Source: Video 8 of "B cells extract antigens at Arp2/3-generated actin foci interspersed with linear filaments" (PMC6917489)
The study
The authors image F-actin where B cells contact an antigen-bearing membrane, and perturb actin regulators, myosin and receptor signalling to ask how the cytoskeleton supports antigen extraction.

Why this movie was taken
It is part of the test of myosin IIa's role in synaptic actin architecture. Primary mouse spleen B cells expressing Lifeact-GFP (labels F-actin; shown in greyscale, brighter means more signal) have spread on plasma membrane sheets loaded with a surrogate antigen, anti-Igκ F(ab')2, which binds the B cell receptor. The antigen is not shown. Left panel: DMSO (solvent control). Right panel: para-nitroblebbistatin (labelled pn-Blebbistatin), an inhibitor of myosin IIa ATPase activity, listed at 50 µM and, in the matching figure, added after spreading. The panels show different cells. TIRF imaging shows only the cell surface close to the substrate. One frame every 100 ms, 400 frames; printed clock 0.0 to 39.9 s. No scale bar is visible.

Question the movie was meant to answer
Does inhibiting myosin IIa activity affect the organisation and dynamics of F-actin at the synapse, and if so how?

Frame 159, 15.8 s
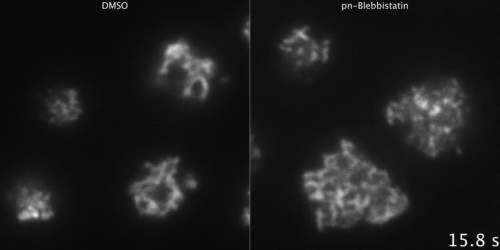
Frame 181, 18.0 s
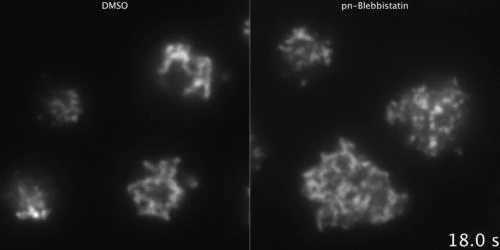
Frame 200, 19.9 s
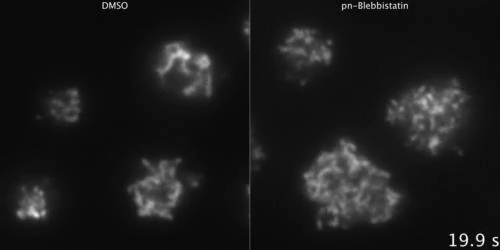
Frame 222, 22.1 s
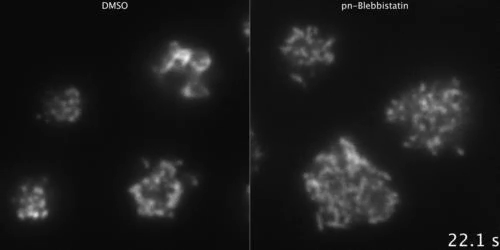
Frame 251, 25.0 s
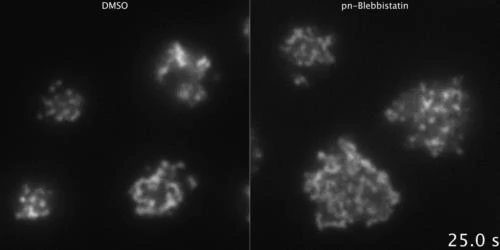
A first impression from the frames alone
Stepwise footprint growth by capturing discontinuous satellite contacts. Frames: this is the clearest case of sustained footprint growth. It does not advance as a continuous front. A separate focus appears across a dark gap, flickers, brightens (frames 217-251), grows an arm (263-297), is bridged by about frames 308-320, and becomes part of the network. Another outlier then appears beyond the opposite edge. Established: B cells can probe antigen membranes with protrusions. Inference: an overhead protrusion outside the TIRF field may land first, with synaptic actin filling in between only after local receptor engagement. Inhibiting myosin could favour this by lowering tension, or the cell may simply be spreading late.

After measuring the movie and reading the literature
Off-sheet B cell spreads, partly by patches
One small drug-treated B cell (1 of 3 in its panel) more than doubles its actin footprint in 40 seconds, partly by touching down in separate spots, one of which clearly joins up, but it sits off the antigen sheet and most of its growth is ordinary edge advance.

What cannot be tested comes first: without a membrane dye, an axial view or antigen over time, this movie cannot show why the cell spreads or whether membrane bridges the gaps. What follows concerns one cell.

B cells touch a surface with scattered protrusions and then spread. Here one of three complete myosin-inhibited cells grows, from about 4.8 to 12.7 um2, while its neighbours stay steady or shrink slightly. A focus below it brightens from about frame 200, grows an arm and is bridged by about frame 314; a second, opposite, from about 310, is only partly joined at the end.

The title's mechanism is overstated. Area rises almost linearly from frame 80 (0.26 um2/s, r=0.986), before the capture. Detached patches pioneered 23% of new area at the main threshold, 3-34% across thresholds; the rest was attached advance. Several earlier touch-downs faded. Haze on the lower side in the first second suggests an overhanging edge there, but the upper-right site was dark beforehand and a non-growing DMSO cell has similar one-sided haze. Overhang therefore remains an inference.

The source figure shows these same cells with antigen. The two larger drug cells lie on the antigen sheet; the growing cell does not, and no clear antigen marks its landing sites. Exposed glass was BSA-blocked. This argues against local receptor engagement, though the still is early and faint. Off-sheet position is not enough: the off-sheet DMSO cell does not grow.

Drug causation is open. None of ten DMSO segmentations grew by 40% or more, against one of three pn-blebbistatin and five of eighteen with other inhibitors. Such small, imperfect counts allow a general inhibitor effect but show nothing specific to myosin. Satellites themselves are common: a shrinking DMSO cell had the same 23% satellite-first share, and an untreated cell in Video 2 lands as separate patches, seen at about 15 s spacing.

The passages I read in the paper use this movie for foci counts and do not mention the growth. The nearest result I opened is in T cells, where transient sub-micrometre contacts precede spreading; B-cell probing protrusions are also established. What remains new is one visible merger of such a contact in one B cell. The practical lesson is that this conspicuous cell is off the antigen sheet and should not be read as a myosin phenotype of the antigen synapse.

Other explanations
Drug effect, by myosin inhibition or inhibitors in general: ~20%. For: growth was counted only in inhibitor panels or non-antigen panels, 1 of 3 pn-blebbistatin and 5 of 18 other-inhibitor segmentations against 0 of 10 DMSO; blebbistatin is reported to impede B-cell contraction. Against: 2 of 3 pn-blebbistatin cells neither grow nor capture (x1.02, x0.91); 1/3 versus 0/10 cannot establish a difference; similar cells occur without pn-blebbistatin.
Local receptor engagement triggers the fill-in: ~10%. For: faint puncta near and under the cell. Against: no clear antigen at either landing site in the one still, which is from about frame 1 and weakly scaled.
Actin assembling under membrane already in contact, so the gap is only an actin gap: ~10% as sole cause, and it could coexist with the best reading. For: lower gap above background throughout. Against: upper-right site dark before.
Debris, neighbour, focus or display artefact: ~5%. Against: arm grows into the body; neighbours do not change in parallel.

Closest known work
Nearest, opened: PMC4361759. T lymphocytes under TIRF touch surfaces through transient ~0.4 um spots lasting under a second to over a minute, and spread after 30-40 contacts. Same: flickering discontinuous touch-downs before spreading. Differs: T cells, membrane dye, first minute, no drug. Left as new: one B cell, Lifeact, in which a detached contact is seen to join the growing footprint.
PMC6591008 (opened): B cells on APCs extend and retract Arp2/3-dependent actin protrusions; pn-blebbistatin cells still formed cSMACs. Same: B-cell probing. Differs: antigen present, no growth by detached contacts in the passages read.
PMC10715734 (opened): splenic B cells spread then contract; blebbistatin impedes contraction and reduces inner foci rings. No satellites in the passages read.
Abstracts only: PMC10036606, PMC2639383 and PMC4167701.

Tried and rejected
Bleaching, duplicate frames, saturation and gain: not the cause. Purely stepwise growth: rejected. Capture as the main growth mode: rejected at every threshold from 12 to 45. A pn-blebbistatin-specific effect: not shown, but a general inhibitor effect is not excluded. Off-sheet position as sufficient cause: rejected, 1 of 2. Overhang before landing: supported at one site only and not specific to growing cells. Antigen at landing sites: none clear, one still only.

